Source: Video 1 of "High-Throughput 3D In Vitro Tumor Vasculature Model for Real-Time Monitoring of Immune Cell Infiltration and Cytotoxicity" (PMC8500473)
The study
The authors grow human endothelial cells (HUVECs), lung fibroblasts and colorectal cancer cells together in fibrin gel in an injection-molded microfluidic chip. Perfusable vessels form around cancer cell clusters over 5 days; primary human natural killer (NK) cells are then added to the vessels by gravity-driven flow and filmed.

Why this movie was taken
It belongs to a set testing NK cells against different colorectal cancer lines; here the line is HT29 (subtype CMS3). By the paper's labelling, red is vessels (lectin), green is cancer cells (EpCAM), white is NK cells (CellTrace Far Red) and blue is dead cells. Fibroblasts have no stated label. Single panel, confocal live imaging at 37°C. The printed clock, read as hours:minutes, runs from 00:00 to 22:40 over 273 frames (about 5 min per frame). Scale bar 200 µm. The NK cell dose (0.05 or 0.1 million per ml) is not stated for this movie.

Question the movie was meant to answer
How do NK cells distribute and move relative to the vessels and the HT29 clusters over about a day, and does cell death change, where and when?

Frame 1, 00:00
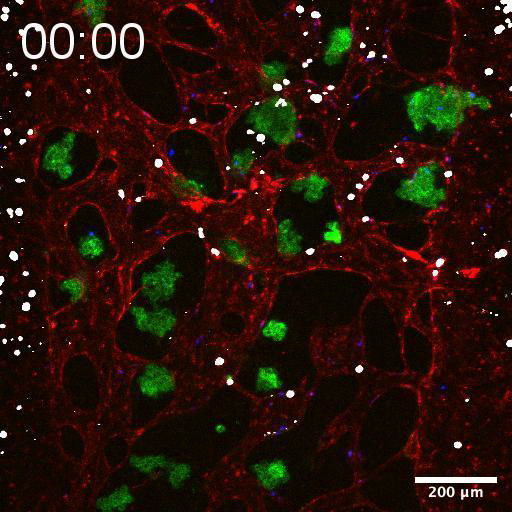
HUVECs have self-assembled with lung fibroblasts in fibrin into a branching vascular bed. Its lectin-stained walls enclose avascular islands of gel, and most HT29 cells sit in or against these islands as compact, EpCAM-positive clusters roughly 50 to 150 µm across, as expected of an epithelial line that keeps its cell-cell adhesions. The fibroblasts are unlabelled; in such cultures they supply matrix and angiogenic factors that stabilise vessels.

NK cells delivered into the lumens must arrest on endothelium, cross it, migrate through fibrin and touch a tumor cell before they can kill, typically by releasing perforin and granzymes. The experiment asks how far they get along that route, and whether death follows.

At the start, NK cells are mostly rounded and scattered singly or in small clumps. Many lie toward the two lateral margins, probably nearer where they entered, while others line vessel walls between islands. A few overlap or adjoin HT29 clusters in the upper centre, but without depth information this does not establish extravasation or contact. Dead-cell signal is sparse, dotted along vessels and on a few clusters. With so little NK contact, it probably reflects mostly background death from culture, and is the baseline for judging later killing.

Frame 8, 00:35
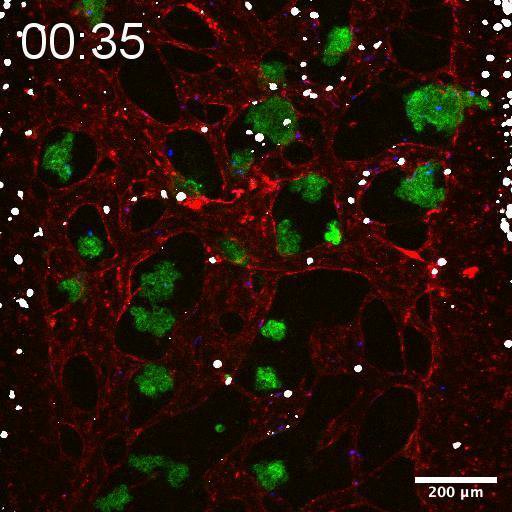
NK cells are still being delivered and sorted by whether they hold onto endothelium, and there is no sign yet of coordinated attack. Along the right margin they build up into a dense band, mostly late in the interval, while those at the left margin keep changing position. That pace suggests flow or settling carries loosely held cells there, probably from the neighbouring channel, rather than crawling or division.

By contrast, the NK cells lining the vessel beside the right-hand HT29 island barely shift in 35 min. They are probably arrested, through integrin adhesion to endothelial ICAM-1 or by wedging in narrow lumens; the movie cannot separate these. Other NK cells in the upper centre rearrange, and one now persistently overlaps the large HT29 cluster there, though it could lie in a vessel above or below.

HT29 clusters keep their shape and EpCAM signal. A faint dead-cell patch begins to grow at the lower end of the upper-left cluster with no NK cell seen within about 20 µm of that tumor, so this death probably comes from culture stress rather than attack. Clusters that NK cells overlap show no such rise.

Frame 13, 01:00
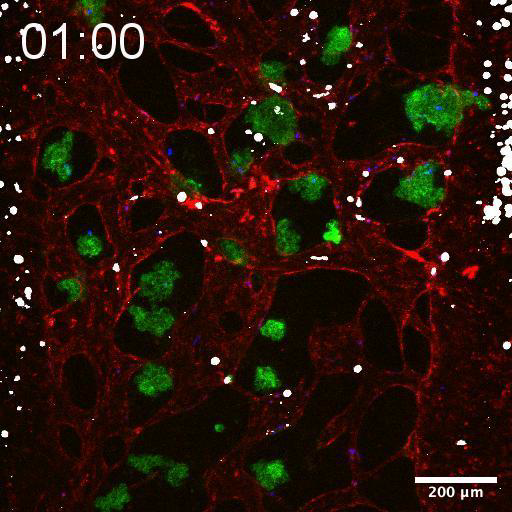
NK cells held in the vascular bed are starting to crawl, a step beyond simple arrest. The one above the large lower island is round until 00:40, elongates from 00:45 and by 01:00 lies stretched along the vessel wall. Others in the upper centre also lengthen. Such polarisation, with actin pushing at the front and myosin contracting the rear, usually precedes patrolling or transmigration, but no cell is clearly seen crossing the wall.

Beside the right-hand HT29 island, one previously stationary NK cell slides roughly 40 to 50 µm along the wall, mostly in the last 10 minutes, and another elongates. Its neighbours barely move, so this cell was probably adherent rather than wedged.

The NK cell overlapping the upper-central HT29 cluster turns irregular and keeps reshaping in place, perhaps probing tumor cells, though depth remains unresolved. The right-margin band thickens into clumps. HT29 clusters keep their shape. The dead-cell patch on the upper-left cluster keeps growing without any NK cell near it, while contacted clusters show no new death, so motility is rising before any killing that could be tied to NK cells.

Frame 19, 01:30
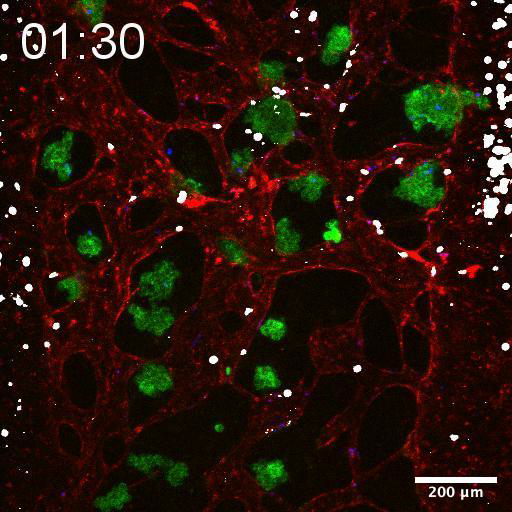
NK cells are now travelling through the vascular bed rather than only stretching in place. The elongated cell above the large lower island leaves its place within minutes, and NK cells shuttle through the tissue between there and the right-hand HT29 island. Some steps approach 10 µm/min, suggesting amoeboid crawling, though gentle flow could help and identities are uncertain in the cluster. Three rounded cells lining that island still do not move, so arrest and motility coexist.

Beside the upper HT29 cluster, NK cells draw out along the curved wall, probably crawling in a narrow lumen. The NK signal overlapping the upper-central cluster breaks into small spots, which weakens the idea of stable engagement.

Lower down, an NK cell overlapping a tiny EpCAM-positive body separates, leaving it EpCAM-positive without dead-cell signal. A dead-cell spot near the right-hand vessel appears as an NK cell shifts, so it may simply be uncovered. On the upper-left HT29 cluster the dead-cell patch is still enlarging with no NK cell beside it; other clusters show no sustained rise.

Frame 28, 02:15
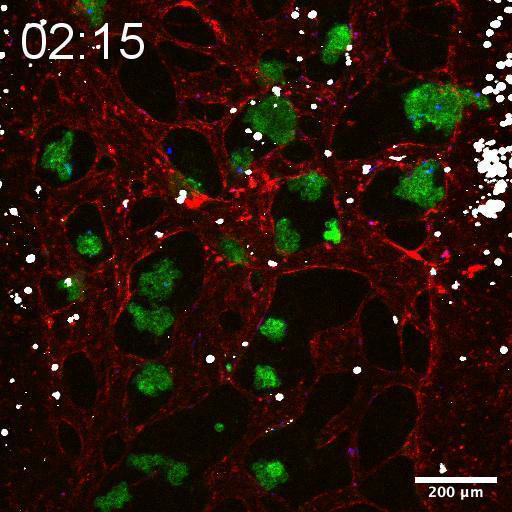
NK cells are now moving from the margin into the vascular bed, apparently using the vessels as tracks. One leaves the right side from about 01:40 and follows the vessel above the right-hand HT29 island, covering roughly 160 µm in 25 min if it is one cell throughout, then lies stretched along the wall. That pace of 6 to 7 µm/min, changing shape and curved path fit integrin-based crawling on endothelium, though residual flow could contribute. As it arrives, a cell that had rested on that wall appears to slide along to join its neighbour, while other rounded cells stay put, so holding is local to individual cells and reversible. The right-margin clump also loosens on its inward side, probably as cells crawl out.

By the small lower-left HT29 cluster, an NK cell crosses its avascular gel and overlaps the EpCAM signal from 02:00 to 02:15. Two rounded cells at the lower edge of the upper-central cluster also persist. These are candidate contacts, unresolved in depth. No contacted HT29 cluster shrinks, loses EpCAM or gains sustained dead-cell signal. The untouched upper-left cluster's dead-cell patch levels off by about 02:00, so recruitment is outpacing any visible killing.

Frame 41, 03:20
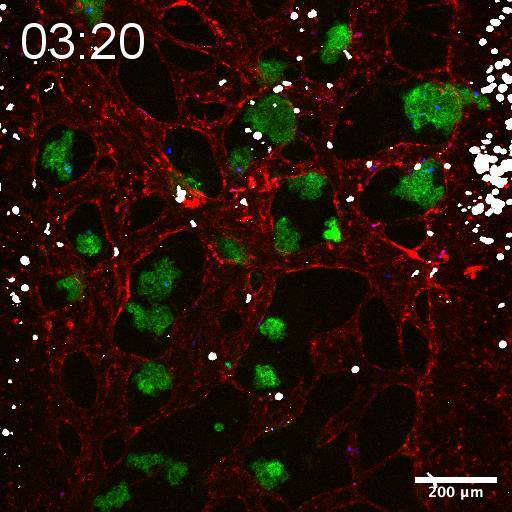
NK cells are now searching the HT29 clusters, and most encounters look brief. The cell stretched along the vessel above the right-hand island lingers there, rounds up by 02:50, then seems to move about 40 µm off the wall to the upper edge of the HT29 cluster, where it holds from 03:10 to 03:20. If it is one cell, its slow pace of about 2 µm/min and its stop at the tumor suggest crossing and engagement, but it could also lie in a vessel above or below.

By the small lower-left HT29 cluster, the overlapping NK cell has left by 02:35, and the tumor cells stay EpCAM-positive without new dead-cell signal. Either it never touched them or it let go without visible killing, perhaps because inhibitory receptors recognised MHC class I.

Elongated NK cells keep passing through the junction below the right-hand island, while cells at the lower edge of the upper-central cluster persist. HT29 clusters show no sustained rise in death, so lasting contact is still rare.

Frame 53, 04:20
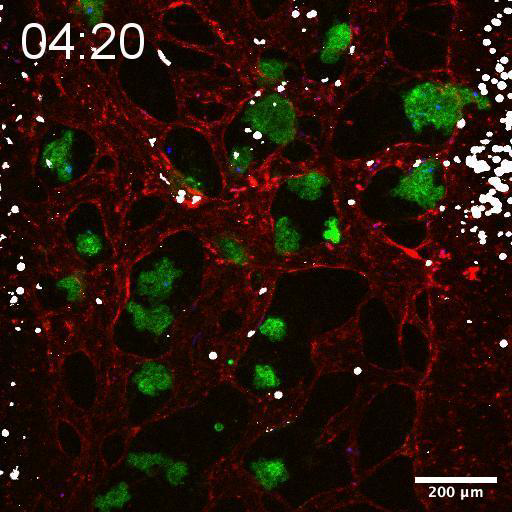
NK cells are reaching more HT29 clusters, and a few now stay, though most contacts remain brief. The cell at the upper edge of the right-hand HT29 cluster stretches and shifts slightly around 03:50 to 04:10 but is still there at 04:20. Over an hour in place makes adhesion to tumor or adjoining endothelium more likely than a chance pass, although depth is unresolved. At the large upper-right cluster, NK cells first overlap the tumor edge around 03:50 to 04:00. One is then on the adjacent vessel wall and sits rounded at the cluster's lower edge by 04:20, probably having crawled in from the nearby margin.

Elsewhere, NK cells gather at the lectin-bright junction beside the small central HT29 remnant, with elongated cells along the vessel leading there. Local chemokines or a narrowed lumen could hold them. Late overlaps also appear on the upper-left cluster and the small one below the upper-central cluster.

HT29 shape, EpCAM and dead-cell signal remain stable, so contact has not yet become visible killing.

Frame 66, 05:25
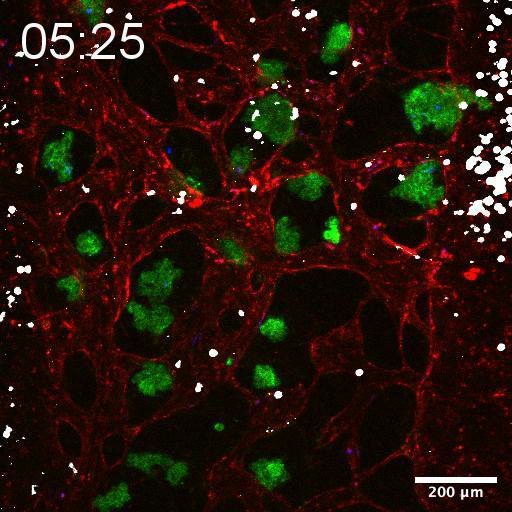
NK cells are now crawling over HT29 clusters rather than only touching and leaving. The cell at the upper edge of the right-hand cluster moves along the tumor margin facing the avascular gel, covering roughly 50 µm in 65 min. It repeatedly lengthens, then ends compact and still against the tumor. Travel away from any visible vessel wall strengthens the case that it has extravasated and is scanning tumor surface, though depth remains unresolved.

At the large upper-right cluster, the edge cell steps about 40 µm onto the EpCAM signal within 10 min, then stays round and nearly fixed for almost an hour, fitting firm adhesion and possibly a synapse. By 05:25 several NK cells, some elongated, rim the upper-central cluster. Chemokines from tumor or stroma might draw them there. The overlaps on the small cluster below it and on the upper-left cluster have ended.

Neither the longer contacts nor these brief ones bring EpCAM loss or a sustained dead-cell rise, so engagement still precedes any visible killing.

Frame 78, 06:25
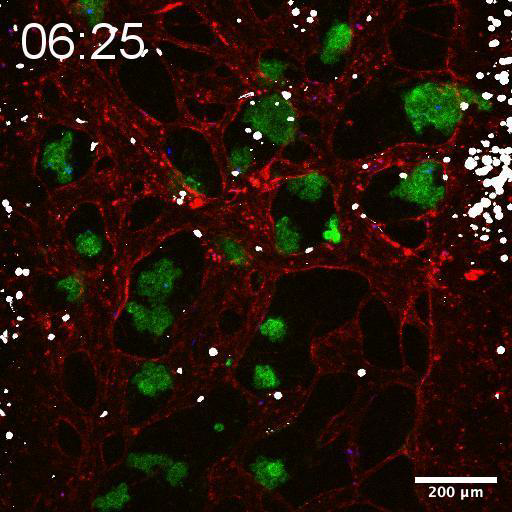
NK cells are now behaving in two ways: patrollers keep moving through the left-hand vascular bed, while cells on a few tumors hold still. Cells spread inward from the left margin. An elongated one reaches the wall below the small left-hand HT29 cluster around 05:45, lies beside the tumor at 05:55 and is gone by 06:05. Others pass along the edge of the island holding the paired HT29 clusters. If the NK cells seen there from 06:05 to 06:25 are one cell, it covers over 10 µm/min, fast for crawling, so flow or different cells may contribute.

The scanning cell at the right-hand HT29 cluster now barely moves for an hour, and the round cell on the large upper-right cluster stays put for about two. Firm adhesion is likely, but both clusters remain intact and EpCAM-positive without new sustained dead-cell signal. These contacts may be inhibited, slow to kill or separated in depth. NK cells around the upper-central cluster rearrange, apart from one lower-edge cell that holds.

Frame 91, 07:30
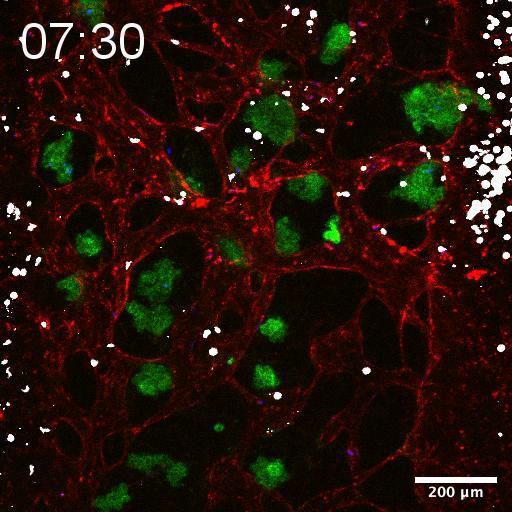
NK cells are patrolling the left-hand vessels heavily, and almost none of them settle on a tumor. One cell traces the wall of the island holding the paired HT29 clusters from 06:25 to 06:50, covering roughly 370 µm at about 15 µm/min if it is one cell, so flow may help it; the wall beside the tumor is empty again by 07:00. Another touches the top of the small lower-left cluster at 06:35 and is gone by 06:45. One meets the edge of the cluster below the paired ones at 07:00 and has left by 07:10. Such contacts, if real, are shorter than the 10 to 20 min conjugations that led to granule killing by primary NK cells of another tumor line, although brief ones could deliver death-receptor signals there (PMC5216932).

Against this traffic, the round cell right of the paired clusters stays fixed even as motile cells arrive beside it, so its arrest is probably its own state or a local trap rather than a blocked vessel.

At the right-hand HT29 cluster, the scanning cell shifts only about 20 µm, while the cell on the large upper-right cluster has now held for about three hours. Around the upper-central cluster, one overlapping cell has left, but the lower-edge cell remains. No HT29 cluster loses EpCAM or gains sustained dead-cell signal; the old spots on the upper-right cluster have instead faded, so long residence has not become visible killing.

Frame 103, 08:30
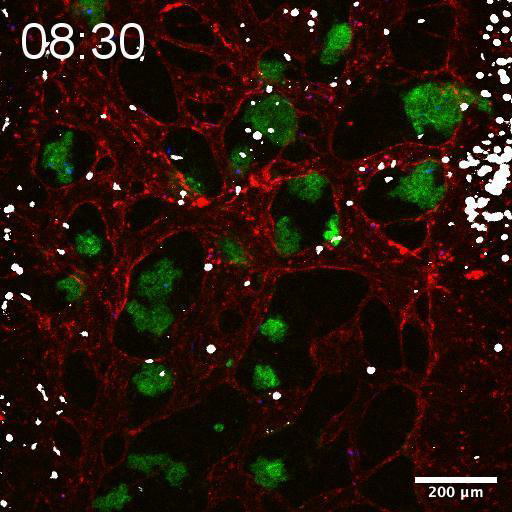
NK cells now appear to cross the avascular gel itself, the step that links vessel patrol to tumor search. One leaves the vessel wall bordering the island beside the large upper-right HT29 cluster around 08:00. NK signal then appears in the gel at 08:10, dimmer and further across at 08:20, and at the tumor's lower tip by 08:30. If this is one cell, it averages roughly 7 µm/min, fitting amoeboid migration through fibrin; the dimming probably reflects a change in depth.

At the right-hand cluster, the long-resident scanning cell reshapes, slides off the tumor after 08:00 and ends about 30 µm away in the gel. Its departure argues against a stable killing synapse and strengthens the case for extravasation.

At the small bright central cluster, an NK cell stretches thinly along the wall beside it at 08:10, and NK signal overlaps the tumor from 08:20, a new candidate contact. On the cluster below the paired clusters, an NK cell reaches the upper border at 08:00 and has crawled across the tumor by 08:25, with another at the border by 08:30. The round cell on the upper-right cluster stays put, now for about four hours. No tumor shows EpCAM loss or sustained new dead-cell signal.

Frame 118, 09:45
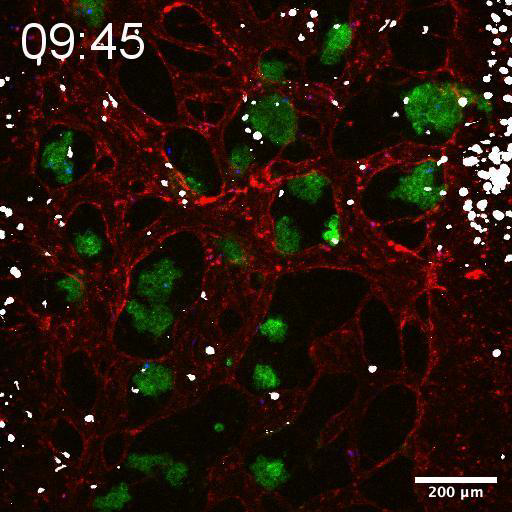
NK cells now reach HT29 clusters repeatedly, and the first deaths that could be killings appear. On the cluster below the paired clusters, NK cells keep crawling over the tumor and meet at its upper border by 09:15. When they shift aside at 09:30 a dead-cell focus lies in that spot, and it is still there at 09:45. A second focus arises on the upper border of the upper-central cluster from about 09:15 to 09:30, just after NK cells crawled across that tumor and off its nearby edge. Death where NK cells had just been fits a delivered hit, through granules or death receptors, but either focus could be a dying NK cell, and depth is unresolved. Both clusters remain intact.

Other contacts last without death. At the small bright central cluster, the contact first seen at 08:20 persists beyond an hour while the NK cell spreads, elongates and ends compact against the tumor; EpCAM stays bright there. The right-hand cluster regains an overlapping NK cell by 08:55 as one disappears from the nearby gel, so the departed cell may have returned; overlap comes and goes while another holds the lower edge. At the upper-right cluster, NK cells appear late at the gel-facing edge, while the round resident has stayed over five hours.

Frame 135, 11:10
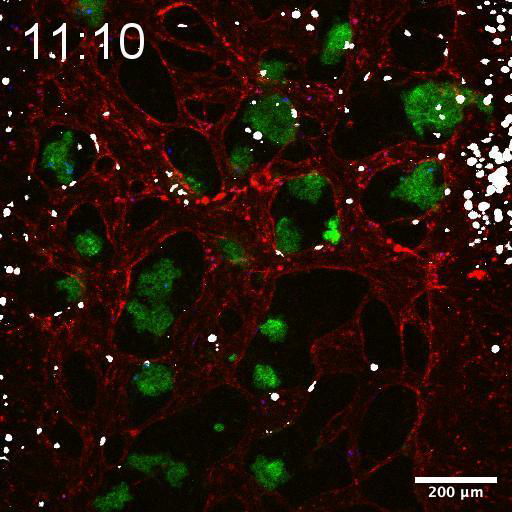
NK cells are now leaving tumors as readily as they reach them, so even hours of contact can end without visible destruction. At the small bright central HT29 cluster, the NK cell seen there since 08:20 moves to the lower edge by 10:30, stretches along the neighbouring wall and lies about 40 µm away by 11:10. The tumor keeps its shape and EpCAM, with no evident dead-cell signal, so that contact was probably inhibited or never triggered effective granule release.

By the large upper-right cluster, several NK cells roam the avascular gel. One at the tumor's gel-facing edge appears to detach, and others reach the far wall, while new overlaps form on the tumor by 10:55. The round resident has now stayed nearly seven hours. The right-hand cluster loses its overlaps by 10:15.

Below the paired clusters, the dead-cell focus holds its place at the upper edge, and a second, fainter one appears on the adjoining left border by 10:25, along which NK cells had been working. The upper-central focus also persists. Repeated deaths at visited borders make local killing more plausible, though dying NK cells still fit. The clusters stay intact.

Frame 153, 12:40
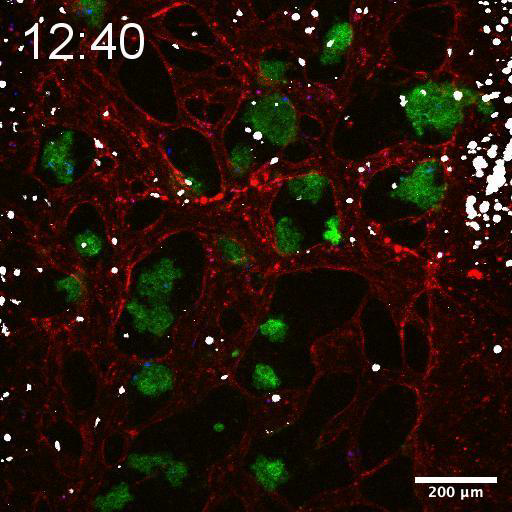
NK cells are now working over the surface of the large upper-right HT29 cluster, with several present at once rather than one resident alone. NK cells draw out across its upper part by 11:40, and from 11:55 others occupy its gel-facing edge, changing shape between contacts, while the round resident has stayed over eight hours. This fits serial scanning, though depth is unresolved, and the tumor stays intact.

Turnover dominates elsewhere. An NK cell lingers along the outer edge of the right-hand cluster until about 12:10; by 12:40 one lies at its opposite, gel-facing tip. NK cells touch the small bright central cluster around 11:40 to 11:55, then leave, and the group beside the central remnant thins.

Below the paired clusters, the NK cell departs by about 11:40, but both dead-cell foci stay fixed on the upper and left borders, the first for about three hours. That excludes mere transient uncovering, though dead NK cells remain as plausible as killed HT29 cells. The upper-central focus also stays. No further foci form in this interval.

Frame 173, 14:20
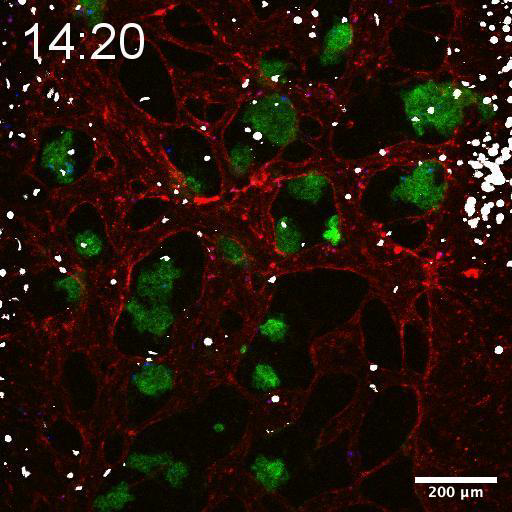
NK cells are shuttling between tumor, gel and vessel, and prolonged scanning still does not turn into visible tumor loss. At the large upper-right HT29 cluster, NK cells spread over the upper surface by 12:55, then gather around the long-term resident from 13:30 to 13:45. An NK cell stays at the resident's site, but its changing outline and close neighbours make ten hours of occupancy by one cell uncertain. In the adjoining gel, NK signal appears nearer the lower vessel by 13:45 and elongated on its wall by 13:55, possibly one cell migrating back from the tumor side.

At the right-hand cluster, repeated contacts at the gel-facing tip and outer edge have ended by 14:05. NK signal overlapping the central remnant at 13:15 is off it by 13:40, and a cell lies about 50 µm further into the gel by 14:05. These departures fit reversible adhesion without effective killing.

Below the paired clusters, NK cells stretch along the upper tumor border, then thin out to one beside the left-hand focus before others return. Both dead-cell foci stay where they were, the first now for nearly five hours, while the EpCAM-positive mass remains intact. Local death is therefore plausible, but its cell type and cause remain unresolved.

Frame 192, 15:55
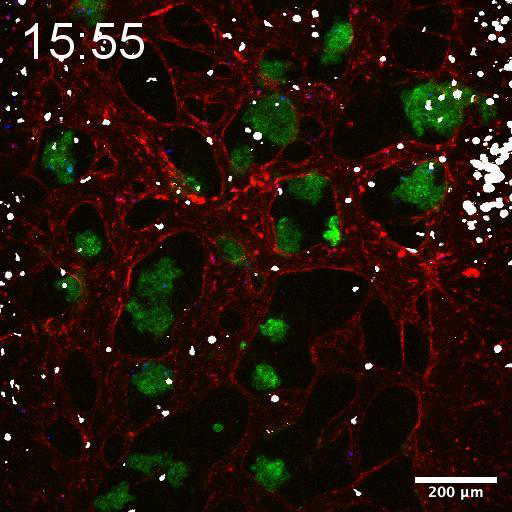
NK cells are now reaching tumors by slow interstitial migration as well as by vessel patrol. In the island holding the central HT29 remnant, an NK cell lies off the vessel wall at 14:20 and advances in small steps, overlapping the EpCAM signal by 15:55. If it is one cell, it covers roughly 70 to 80 µm at about 1 µm/min, far slower than the patrollers and consistent with squeezing through fibrin; NK cells averaged 0.4 to 2.4 µm/min in a synthetic 3D gel (PMC13518586). Others wander over tumor-free gel, so entering gel alone does not show tumor-directed chemotaxis; search may be partly random.

Contacts remain reversible. NK overlap on the small left-hand cluster ends by 15:10, returns at 15:25 and then shifts around its edge. NK cells also revisit the upper-left cluster and reach a lower-left one late. Several still occupy the large upper-right cluster.

Death spreads a little. Below the paired clusters, a third dead-cell focus forms on the right-hand border from about 14:50 and is distinct by 15:35, where an NK cell then overlaps. Foci on the upper-left and upper-central clusters persist unchanged. HT29 clusters keep their shape and EpCAM, so wider access has not produced visible tumor loss.

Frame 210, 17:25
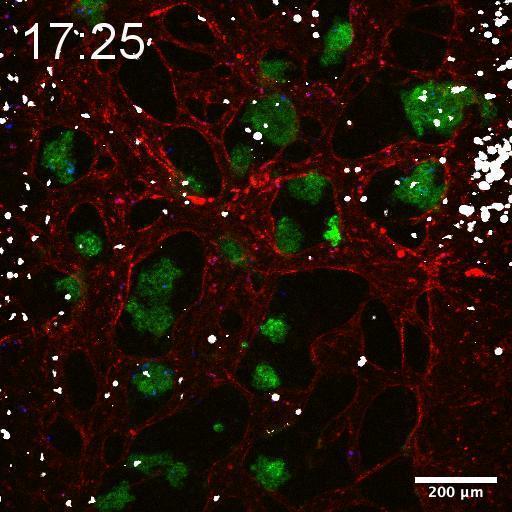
NK cells make a burst of visits to the upper-left HT29 cluster and then leave, yet hold the lower-left one throughout, so brief scanning and long occupancy coexist on the left-hand tumors. At the upper-left cluster they gather at the gel-facing upper edge by 16:10, lie stretched over the tumor border at 16:25, and have mostly gone by 16:40. The pre-existing dead-cell signal on the opposite, lower side does not change, which argues against this visit having caused it.

At the small left-hand cluster, NK cells appear in the adjoining gel at 16:40 and 16:55, and one lies flattened against the tumor at 17:10, with only a small overlap left by 17:25. The lower-left cluster is overlapped in every frame, by one cell or several in turn, without dead-cell signal. The slow migrant's overlap with the central remnant had ended by 16:10, so reaching a tumor through gel does not ensure lasting adhesion.

The right-hand cluster regains overlapping NK cells, several still occupy the large upper-right cluster, and the upper-central resident stays round and fixed. Below the paired clusters, NK overlap returns from 16:40 and a further small dead-cell focus shows at the lower edge by 17:00. Clusters remain EpCAM-positive and intact, so access seems less limiting than productive triggering, perhaps because inhibitory signals dominate.

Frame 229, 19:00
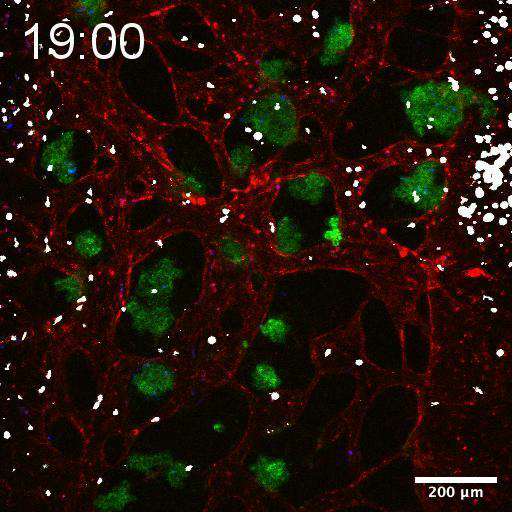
NK cells now extend their search to the paired HT29 clusters in the large left-central island. NK signal overlaps the upper cluster from 18:30 in every frame, lies stretched over it at 18:45 and remains, more compact and slightly further in, at 19:00. If this is one cell, it covers under 50 µm in 30 min, closer to slow probing than to fast vessel patrol, though it could lie above the tumor.

At the lower-left cluster, NK cells gather over the tumor from 18:10 to 18:45, then shift to its lower edge by 19:00. Others enter the gel above the small left-hand cluster around 18:30 to 18:45, but none clearly settles on it.

Death rises slightly. On the upper-central cluster, new dead-cell foci appear on its left side from about 17:40 and are clear by 19:00, after NK cells crawled over the tumor. On the upper-left cluster, NK signal sits at the lower outer edge from 18:30, near dead-cell signal that long predates it. Below the paired clusters, NK overlap ends by 18:05, leaving small foci scattered around the tumor rim. Dead-cell spots also accumulate outside tumors along the left margin, and could be stromal, endothelial or NK cells. HT29 clusters stay intact and EpCAM-positive, so most contacts probably remain reversible or ineffective.

